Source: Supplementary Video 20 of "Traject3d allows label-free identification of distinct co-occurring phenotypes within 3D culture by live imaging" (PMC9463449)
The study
The authors grow human prostate cancer PC3 cells and PC3-derived sublines from single cells on a thin layer of Matrigel, film them by phase contrast every hour (IncuCyte, 10x), track each object, sort it at each time into lettered states by size, shape and movement, and group tracked objects with similar state sequences into numbered trajectories.

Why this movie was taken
There is one animation per trajectory; this is trajectory 20. Left to right: a motif in which letter height is the proportion of each state, in 12-hour steps; a principal component map of states drawn as outlines, with lines for transitions, circles for staying in a state, and grey level for proportion; a phase image of one spheroid chosen by computer as representative, its outline coloured by its current state; and a plot of area, displacement and distance travelled against frame number. There is no fluorescent marker. The printed clock runs from 1 to 96 hrs over 96 frames. No scale bar is visible, and the exact subline of this spheroid is not stated.

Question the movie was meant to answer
Which states do objects in this trajectory occupy over four days, and how do the representative spheroid's size and movement behave?

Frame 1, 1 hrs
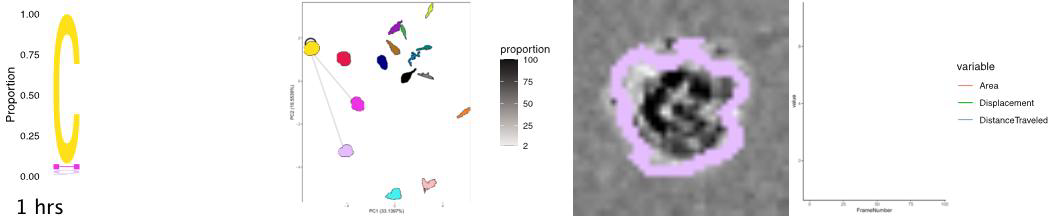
PC3 cells are human prostate cancer cells from a bone metastasis, known to lack PTEN and also alpha-catenin, the usual link between cadherins and actin (PMC3554680). Here they grow from single cells on Matrigel, a basement-membrane gel rich in laminin and collagen IV. In related work PC3 cells plated this way build multicellular acini around a lumen, with imaging beginning about four hours after plating (PMC9997661). Integrins grip the matrix while cortical actomyosin, and junctions once cells multiply, favour a compact ball. Growth enlarges that ball, and protrusion can spread it or send cells out to invade. The experiment asks how these balances play out over four days, reading behaviour only from outline shape, size and movement.

At the first hour, nearly all objects in this trajectory share one compact, rounded state, C, at roughly 90% of the motif, and the map's loop shows most staying there. Faint lines link C to two other fairly rounded states, with none to the elongated forms, so protrusive shapes are essentially absent from the group.

The representative spheroid is in one of those minority states rather than C. Its mottled, phase-dense body is compact with a slightly lobed edge. It could be one rounded cell or a small clump, since no cell boundaries are resolved and no scale is given. The outline sits outside the body, so some irregularity may come from segmentation. The traces are still empty.

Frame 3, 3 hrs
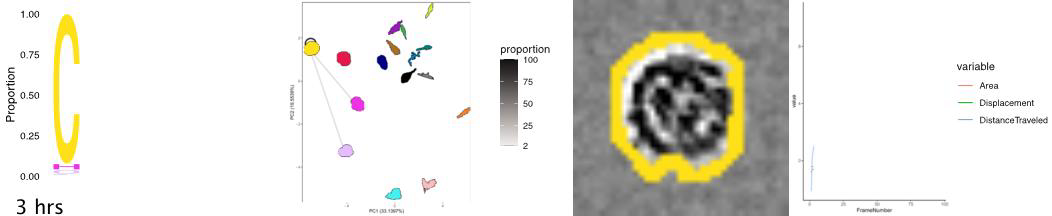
The spheroid joins its group's dominant compact state: it is classed as C by hour 2 and stays there at hour 3, as the lobed edge gives way to a rounder margin. Contractile cortical actomyosin could round up a body this fast by pulling in small bulges. However, the hour-1 outline also took in pale edge material and a small side bump, so the switch may partly reflect segmentation rather than a real change of shape. A notch remains in the lower outline at hour 3, while the body beneath it is nearly round.

The dark body covers about a third more area at hour 3 than at hour 1. That is too fast for growth, so settling or flattening on the gel, or a focus change, is more likely.

The dense interior pattern is rearranged each hour, which would fit moving contents, cells shifting or the body turning in place, but focus drift could do the same. The distance-travelled trace has begun with a steep climb. Because plots for other trajectories climb at the same hours, this probably comes from the imaging, not from this spheroid's migration. The group's motif and map are unchanged, with C still dominant.

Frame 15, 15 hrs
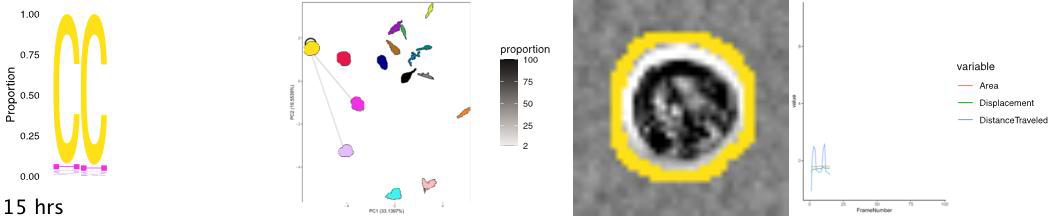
The spheroid holds itself as a compact ball through this half day, neither spreading nor sending out a lasting protrusion. It is classed as C every hour, and the notch of hour 3 is gone by hour 4. A continuous bright halo, from refraction at a smooth curved edge, now surrounds the body. Cortical tension probably still outweighs pull from the Matrigel.

The dark body covers about the same area at hour 15 as at hour 4, so net growth is not yet detectable. A cell that has not yet divided, or compaction offsetting added volume, could explain this.

Distance travelled spikes twice, near hours 3 to 4 and again around hours 10 to 11, while displacement stays low. The same two spikes appear in the plots for other trajectories, so a shift of the whole imaging field is likelier than jitter of this spheroid. The view also follows the object, so its own migration cannot be read from the picture. A side bump in the outline at hour 9 is gone by hour 10. The interior keeps changing, without a clear sense of rotation.

The group's second 12-hour step repeats the first, showing that C persists across the trajectory.

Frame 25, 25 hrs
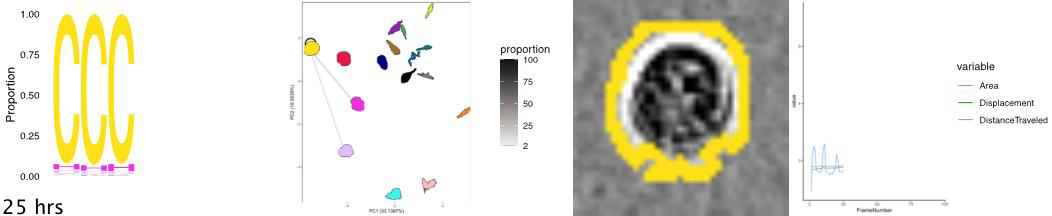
The spheroid keeps its compact form through the end of day one, but its edge is less settled than before. Its outline is notched at hours 18 and 22 and nearly smooth again at hours 20 and 23, so each disturbance is brief. Small blebs or short protrusions that cortical tension soon pulls back could do this. A thin dark crescent lies outside the lower flank at hours 22 and 24, separated from the body by a bright line, and could be a flattened edge or an optical fringe. At hour 25 the bright halo fades along one side, where the outline becomes ragged around a body that is still round. That may be a weak protrusion or merely a boundary poorly detected where contrast drops. It is still classed as C, so this is not a switch to spreading or invasion.

The dark body fluctuates hourly but covers, on average, the same area as in the first half day, so any division has not produced measurable enlargement. A third spike in distance travelled, near hour 20, again coincides with one in other trajectories' plots, so it is probably not this spheroid's movement.

The group's third 12-hour step is again mostly C, with the same small minority, so the compact state remains stable across the trajectory.

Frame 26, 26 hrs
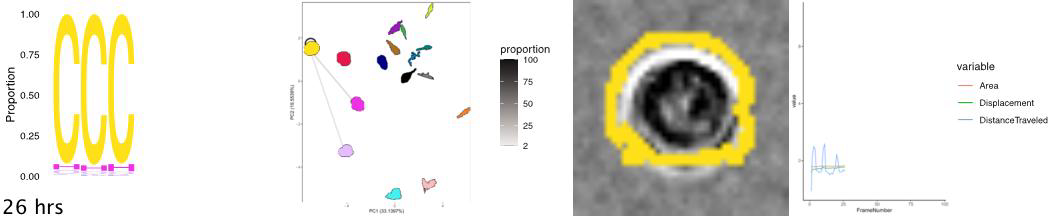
The spheroid remains a compact, cohesive ball, and the ragged edge of hour 25 does not develop into a protrusion. Within an hour that fringe is gone, while the body is as round as before and still classed as C. The outline now runs nearly straight across the lower side and leaves part of the bright halo outside it, which favours poor boundary detection over the weak protrusion considered earlier. A small protrusion pulled back between hourly frames cannot be fully excluded.

The dark body covers about a tenth less area than an hour before and is ringed by concentric bands, with its interior pattern changed again. Cortical contraction could tighten the ball, but a focus shift would produce the same rings and apparent shrinkage, so this is not good evidence of compaction. Swings of this size recur from hour to hour, so no net growth is measurable yet. The plotted area and displacement stay flat, but they are too smooth to follow this spheroid's hourly changes and seem to summarise the group. The group's motif and map are unchanged.

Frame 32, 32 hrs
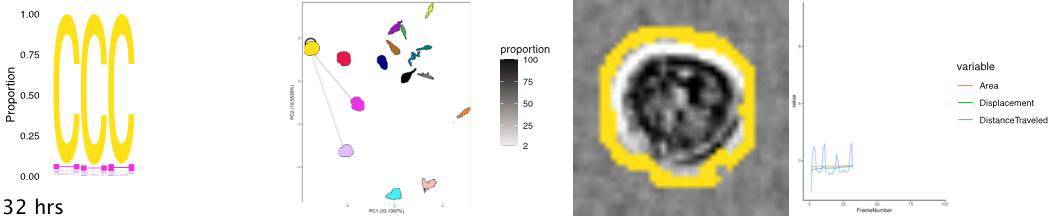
The spheroid keeps deforming and recovering without leaving its compact state. Its body is slightly taller than wide at hour 27, tapered at hour 29, round at hour 30 and flattened along one flank at hour 31, yet it is classed as C throughout. Because the dark body itself changes shape, not just the drawn outline, it is probably contracting unevenly or its contents are shifting, with cortical tension restoring the ball. Focus drift may add to the effect.

The ragged margin keeps returning on the side where the halo is weakest and nearly vanishes at hour 30, so it still reads better as poor edge detection than as a growing protrusion.

By hour 32 the body covers about a third more area than at hour 26 and a fifth more than its first-day average. This weakens any idea of lasting compaction and is a first hint of growth, though one hour could still be a swing. A fourth spike in distance travelled, around hours 31 to 32, coincides with the same spike in other trajectories' plots, so it probably reflects the imaging rather than these shape changes.

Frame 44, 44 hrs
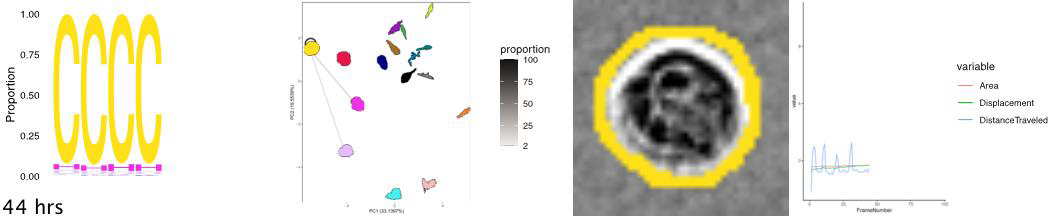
The spheroid stays compact while it begins to enlarge, and its interior gives the first hint of ordered movement. From hour 33 to 44 the dark body covers about a fifth more area than its first-day average, and the enclosing outline widens with it. The rise outlasts the hourly swings, so slow growth is likely, by cell enlargement or division, though no division is visible.

A dark, rounded feature bordered by a pale arc persists through most of this interval. From about hour 34 to hour 44 it shifts gradually from one side of the upper interior past the midline. Its dark core is only about a fifth as wide as the body, so a vacuole, small lumen or small rounded cell could be carried by slow turning or pushed by its surroundings. Because the rest of the pattern cannot be followed with it, whole-spheroid rotation is not established.

The body narrows at hour 42 and broadens again by hour 44, while outline notches at hour 40 also disappear, so cortical tension probably still restores the ball.

Distance travelled shows no new large spike. The group's fourth 12-hour step is again mostly C.

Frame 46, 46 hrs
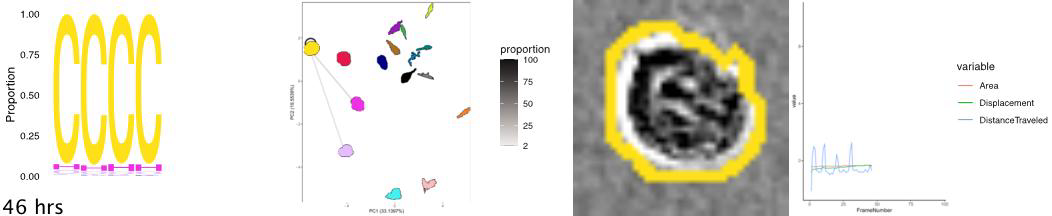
The spheroid remains a cohesive, compact ball at hour 46, still classed as C, but one flank becomes irregular within a single hour. It keeps a smooth outline at hour 45. By hour 46 the body slopes along one upper flank, where the halo fades and the outline forms a notch beside a small bump. Uneven cortical contraction or contents shifting at that edge could reshape the flank, and the bump could be a bleb or short protrusion. The lost halo makes faulty edge detection at least as likely, and one frame cannot show invasion.

The dark feature with its pale arc is still recognisable but no longer advances past the midline. It sits slightly deeper, while the pattern around it becomes oblique bands. This weakens the idea of steady turning and favours local rearrangement, or a focus change.

The body keeps the area it had reached by hour 44, so the irregular flank brings no step in size. Distance travelled shows no new large spike, but that trace appears to summarise the group and says little about this one spheroid.

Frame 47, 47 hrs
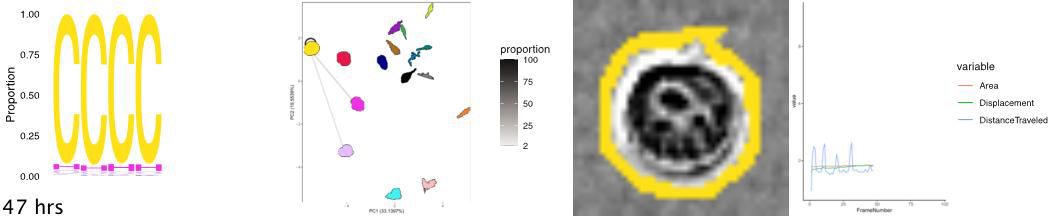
The spheroid recovers its round form within an hour, so the sloping flank of hour 46 was neither the start of invasion nor a lasting loss of cohesion. The dark body is now evenly rounded where it had sloped, and the halo is restored around it. Cortical tension could have pulled the flank back in. However, the body also covers slightly less area and has concentric rings along its lower edge, as at hour 26, so a focus change probably contributes. The decrease is only about 6%, within the usual hourly swing, so compaction cannot be claimed. The outline's new pointed spur lies over pale fringe and background above a smooth body, which favours faulty edge detection over a protrusion.

The dark feature is now enclosed by a nearly complete pale ring, strengthening the case for a discrete structure, such as a vacuole, a small lumen or one small rounded cell. Nothing shows it dividing. The spheroid is still classed as C.

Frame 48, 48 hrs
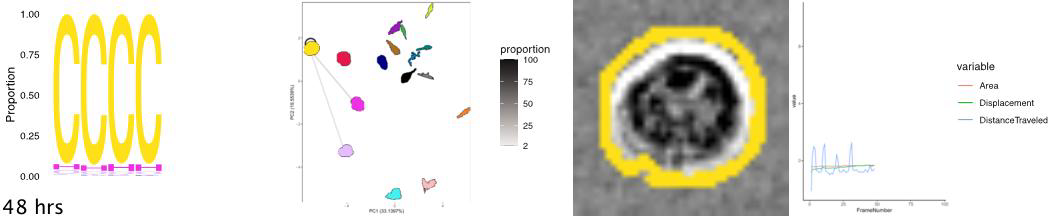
The spheroid reaches the two-day midpoint still a cohesive ball in state C, and its apparent tightening at hour 47 does not last. The dark body is marginally broader again and the concentric rings are gone. Both changes are only a few percent within an hour, so focus best explains the shrinkage and the recovery, although relaxation of cortical tension could contribute. The slower trend is clearer: over the second day's latter half the body averages about a quarter more area than on day one, consistent with slow growth.

The pointed spur has vanished without leaving a protrusion, which supports faulty edge detection. A new notch appears on the lower flank, where the halo is weak, and probably has the same cause.

The dark feature, if it is the same one, now lies against the upper margin, and its pale ring is reduced to partial borders. A cell or vacuole could have shifted outward, but the changed focus prevents a firm match, so the near-complete ring of hour 47 is weaker evidence for a discrete structure than I suggested.

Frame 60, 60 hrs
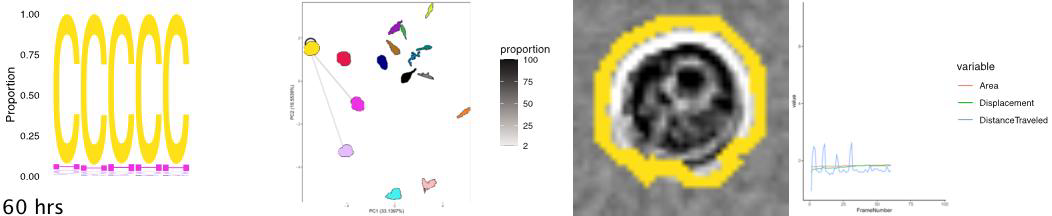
The spheroid stays a cohesive ball in state C through hour 60, while its interior remains mobile. A dark, pale-bordered feature is seen repeatedly: off to one side at hour 50, elongated near the centre at 52, near the upper margin at 54, deeper at 56, near the margin again at 58, and enclosed by an almost complete ring at 60. If it is one structure, it wanders back and forth, which argues against steady whole-spheroid turning. It could be a rounded cell, a vacuole or a small lumen jostled by its surroundings, although focus changes could alter its apparent depth and shape.

The body narrows at hour 54 and rounds again by 56, so cohesion and cortical tension probably still restore it. At hour 60 the lower outline is jagged where the halo is broken, but no clear protrusion extends beneath it.

The dark body now averages nearly 30% more area than on day one, so slow enlargement continues while the round form is kept. Distance travelled shows no new large spike. The group's fifth 12-hour step is again mostly C.

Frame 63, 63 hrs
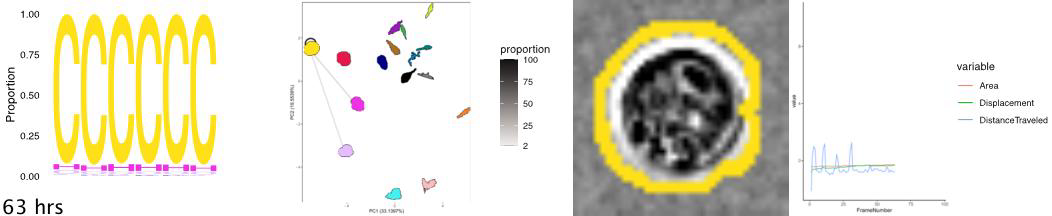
The spheroid keeps its cohesive, rounded form and stays in state C, and part of its interior holds its place for several hours. The dark, pale-bordered feature stays near the upper margin through all four hourly views, shrinking at hour 61 and becoming an oblique oval by 63. This continuity favours one discrete structure, such as a rounded cell, vacuole or small lumen squeezed by its surroundings, and weakens the idea that it wanders freely. Its changing shape could still partly reflect focus.

The body narrows at hour 61 and is broad and round again by 63, too fast for growth, so shifting contents, changing cortical tension or focus must contribute. The jagged lower edge of hour 60 is smooth by 63, while the halo now breaks on the lower side flank beside a thin pale arc. No protrusion persists, so invasion is not supported.

These swings ride on a body that stays clearly larger than on day one. Distance travelled shows no new spike. The group's sixth 12-hour step is again mostly C.

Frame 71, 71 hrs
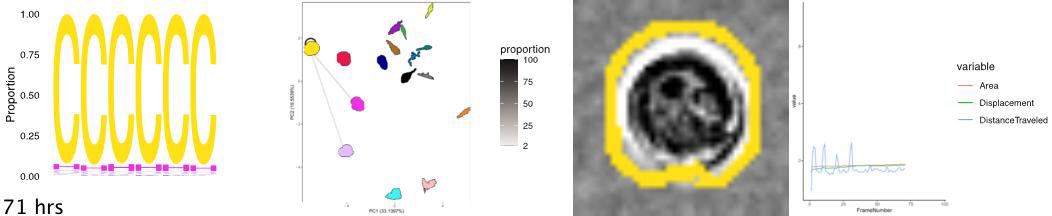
The spheroid stays a cohesive ball in state C, with its interior fairly stable at first and then rearranged. The dark, pale-bordered feature keeps to one side of the upper interior from hour 63 to 68, an oblique oval that broadens against the margin. By hour 70 a rounded dark feature sits across the midline under a pale arc, and it lies there again at hour 71. If it is the same cell, vacuole or small lumen, it moved quickly after hours of holding its place. A different structure coming into focus is equally possible, so rotation remains unproven.

The body tapers below at hour 67, is wider than tall at 70 and rounder by 71, compatible with uneven contraction and recovery. A thin arc persists along the lower flank where the halo is weak. It could be a flattened cell edge or an optical fringe, but it does not extend steadily outward, so invasion is not supported.

The body averages about 30% more area than on day one, though it dips at hours 70 and 71 as the focus or shape changes. Enlargement has therefore slowed or is hidden by these swings. The group's distance trace stays low.

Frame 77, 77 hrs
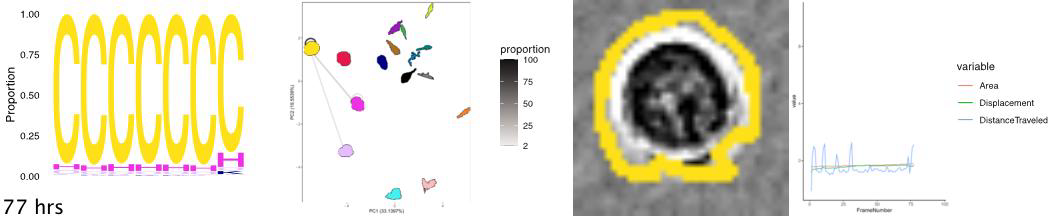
The group loosens its hold on C for the first time. The seventh 12-hour step, which appears at hour 73, shows C falling to roughly 85%, with H enlarged and a trace of K beneath it. The map gains a faint loop on H, so some objects now stay in that state. Some spheroids may be growing or deforming, though outline errors or few objects could also shift these proportions.

The representative spheroid stays in C as a cohesive ball. Its dark, pale-bordered feature holds its place in the upper interior through hour 74, is elongated near the centre at 75, and is unclear at 76. By hour 77 a dark streak runs from the centre toward the lower margin. One cell, vacuole or lumen could have moved inward, but the match fails after 75.

At hour 77 the outline gains a notch and lower shelf beside a still-round body with a broken halo, and a dark sliver lies below the body. A small protrusion is possible, but faulty edge detection is likelier. Distance travelled spikes around hours 76 to 77, yet it does so in other trajectories' plots too, so the spike probably reflects an imaging shift rather than this outline.

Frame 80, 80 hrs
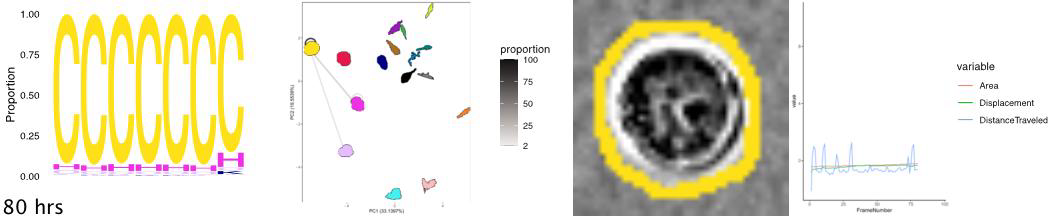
The spheroid regains an even margin within an hour and remains a cohesive ball in C, so the lower shelf of hour 77 did not begin an invasion. The body is as broad as before the disturbance, so its size was not lastingly changed either. The distance-travelled spike falls back at the same time, but as other trajectories share it, its decline says nothing about this spheroid.

The dark sliver beneath the body at hour 77 is replaced at 78 by a thin arc hugging the lower margin. The arc blurs at 79 and is sharp along the lower side flank at 80. A flattened cell or membrane edge could lie there, but its changing sharpness also fits an optical fringe, and it does not reach outward.

Inside, a dark feature with a partial pale border holds its place to one side of the centre from hour 78 to 80, becoming more angular. This is probably one cell, vacuole or small lumen deformed by its surroundings, though it cannot be matched to the streak of hour 77. The group's motif and map are unchanged.

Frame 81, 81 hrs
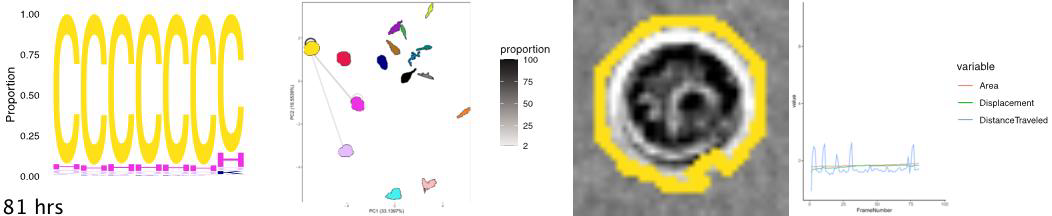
The spheroid remains a cohesive ball in state C, and the thin arc along its lower margin shifts its visible stretch rather than disappearing. The part that was sharp on the lower side flank at hour 80 has faded, while a fine arc still follows the bottom and the opposite lower flank. A flattened cell edge would be unlikely to switch flanks within an hour, so an optical fringe around the curved body is the better reading, though a real membrane edge cannot be excluded.

The outline now cuts inward at the lower flank, where the halo is interrupted, while the body beneath stays almost round. This is probably faulty edge detection again, since no protrusion extends there.

Inside, the dark feature keeps nearly the same place but changes from an angular wedge to a rounded form under a pale arch. Its continuity supports one cell, vacuole or small lumen, perhaps relaxing as its surroundings shift, though focus could also soften its shape. The body's area changes by only a few percent, so no growth step accompanies these changes.

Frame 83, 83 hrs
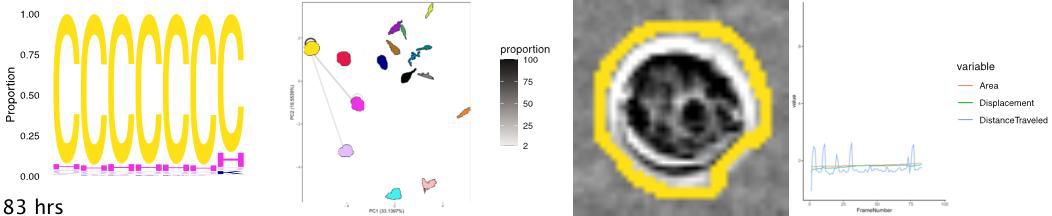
The spheroid remains a cohesive ball in state C, while the dark feature inside keeps its place and changes shape hourly. It is an angular wedge at hour 82 and, by hour 83, a rounded oval almost fully enclosed by a pale ring. This continuity since hour 78 strengthens the case for one discrete structure, probably a rounded cell, vacuole or small lumen squeezed and released by its surroundings, though focus could sharpen its ring.

The body is wider than tall at hour 82, then rounder but flattened along its lower flank at 83. Uneven cortical contraction could do this, but the halo is lost there and the outline cuts straight across, so edge detection exaggerates it.

The thin lower arc is sharp at hours 82 and 83. It still follows the margin without reaching outward, so it does not indicate invasion. The outline now encloses about a third more area than on day one, in keeping with slow growth, while the group's distance trace stays low.

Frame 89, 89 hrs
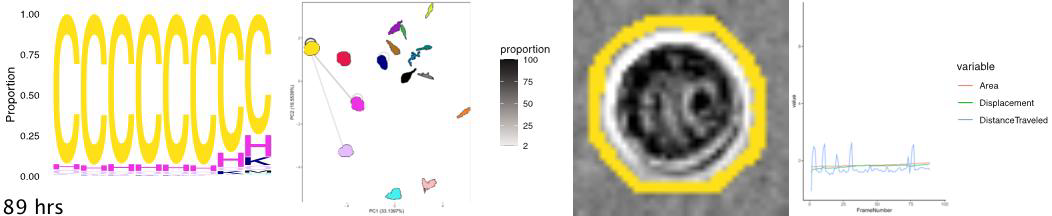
The group drifts further from its compact state while the representative spheroid does not. The eighth 12-hour step, which appears at hour 85, shows C down to roughly three quarters, with H larger and K now a clear minority; the map gains a faint loop on K, so some objects stay there. Continuing the decline from the seventh step, this probably reflects some spheroids enlarging or becoming less regular late in culture, though segmentation errors could add to it. A sliver of M, a state drawn with a tail, lies beneath them, but the map draws no link to elongated forms, so any protrusive behaviour is rare.

The representative spheroid remains a cohesive ball in C, peaked at hour 86 but nearly round by 89. Its dark, pale-bordered feature stays on one flank every hour, opening toward the margin at 85 and more fully ringed by 87 to 89. This is the longest continuous tracking yet, favouring one vacuole, small lumen or rounded cell and arguing against steady turning.

The lower arc comes and goes, sharp at 86 and 89, and never extends outward. The dark body now averages about 45% more area than on day one, so the spheroid has grown slowly without losing its round form.

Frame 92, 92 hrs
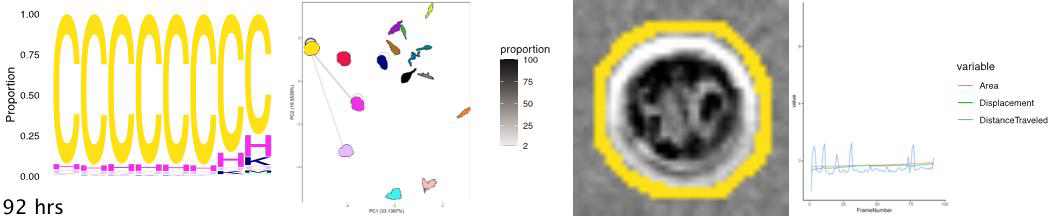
The spheroid remains a cohesive ball in state C, and its dark, pale-bordered feature holds the same flank for another three hours while its shape changes. It is a compact oval well ringed at hour 90, opens toward the margin at 91, and becomes a narrower, slanted oval with a more complete border by 92. This extends the tracking and further favours one vacuole, small lumen or rounded cell deformed by its surroundings. The rest of the interior is repatterned hourly, so those surroundings may be shifting around it, though focus contributes.

The dark body looks smaller and flatter-topped at hour 92, inside a wider halo with blurred bands below. Cortical contraction could do this, but the enclosing outline does not shrink, so a focus change is more likely than compaction. The sharp lower arc of hour 89 blurs by 90 and never reaches outward.

Distance travelled ticks up at hour 92, as it does in other trajectories' plots, so this is probably not the spheroid's own movement. The body keeps the larger size it had reached by hour 89.

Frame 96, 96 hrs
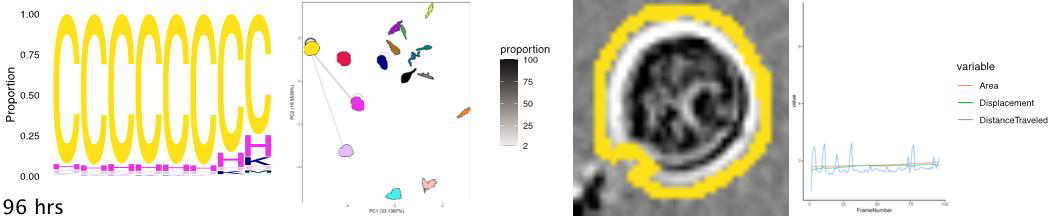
The spheroid ends the four days as a cohesive ball in state C, but small dark structures now appear at its edge. A dark spike crosses the lower halo at hour 93 and is gone at 94, a dark speck sits on the lower side flank at 95, and by 96 a separate dark object lies just beyond the opposite lower flank, where the outline notches inward. These could be brief protrusions, but the detached object makes a small motile cell or drifting fragment passing the spheroid at least as likely. Hourly frames cannot show whether all three are the same object, and no protrusion lasts.

The dark, pale-bordered feature stays on its flank, rounded at 94, larger and angular at 95, oval again by 96, still favouring one enclosed vacuole, lumen or small cell.

Over the last half day the dark body averages about 45% more area than on day one, and the outline widens equally. If it is nearly spherical, its volume has risen roughly 1.7-fold, less than one doubling in about three days. The plotted area rises less because it appears to summarise the group, and the distance spikes are shared with other trajectories. This spheroid therefore grows slowly while staying round, as its group drifts modestly from C late on.

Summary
Cortical tension, and cohesion once cells multiply, are known to favour a compact ball, while growth and protrusion oppose it. This spheroid stayed compact for four days and grew slowly. It began in a minority rounded state at hour 1, entered C by hour 2 and was in C every hour through 96. Its margin was repeatedly notched or flattened (hours 25, 46 and 77), then recovered within hours. Uneven contraction may contribute, but the broken halo implicates edge detection. The dark body showed no net growth between hours 2 and 24, then rose to about 45% more area over the last 12 hours, roughly 1.7-fold in volume if spherical. Its interior kept changing, with a dark, ringed feature on one flank from about hour 78. The plotted distance spikes (near hours 3 to 4, 10 to 11, 20, 31 and 77) recur at the same hours in other trajectories, so they probably mark shifts of the imaging field, not jitter of this spheroid. The group held roughly 90% C through six steps, then fell to about 85% and three quarters as H and K grew. No lasting protrusion formed.

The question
Trajectory 20 objects mainly occupy C. H and another rounded state are small minorities early on, and H and K expand in the last two 12-hour steps, with a sliver of the tailed state M. The map links C to two fairly rounded states and later adds faint loops on H and K, with no drawn link to elongated forms, though links too rare to draw could exist. The representative spheroid stays in C after hour 1 and enlarges slowly. Its own movement is not answered: the picture follows the object, and the plot appears to summarise the group, where displacement rises only gently. The movie answers clearly for state occupancy (hours 1, 73, 85 and 96), partly for size, and not for mechanism. No scale is given, outline errors add scatter, and one spheroid cannot show the group's variation or represent its late shift.

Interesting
1. The spheroid grows by less than one doubling of volume in four days, although proliferating PC3 cells typically divide about every one to two days. This could mean slow cycling, arrest with cell enlargement, division balanced by loss, or one large rounded cell rather than several. Confidence is moderate to high for slow enlargement and low for its cause. A nuclear label, a FUCCI cell-cycle reporter and a death dye would separate these.

2. A dark, ringed feature recurs inside from about hour 34 and holds one flank late (hours 80 and 96). Its dark core is about a fifth as wide as the body. It could be a vacuole, a small rounded or engulfed cell, or a lumen, which PC3 acini are known to form (PMC9997661). Confidence is moderate that the late structure is discrete, but low for its identity and its match to earlier views. Confocal imaging with membrane, nuclear, lysosomal and apical markers would test this.

3. The group loosens from C after hour 72, and a dark object lies beside the spheroid at hour 96. The shift could reflect late enlargement or shape change, and the object a shed or visiting cell. Confidence is moderate for the shift and low for any connection. Per-object tracks with manual outlines, longer filming and mosaic-labelled cells would test both.

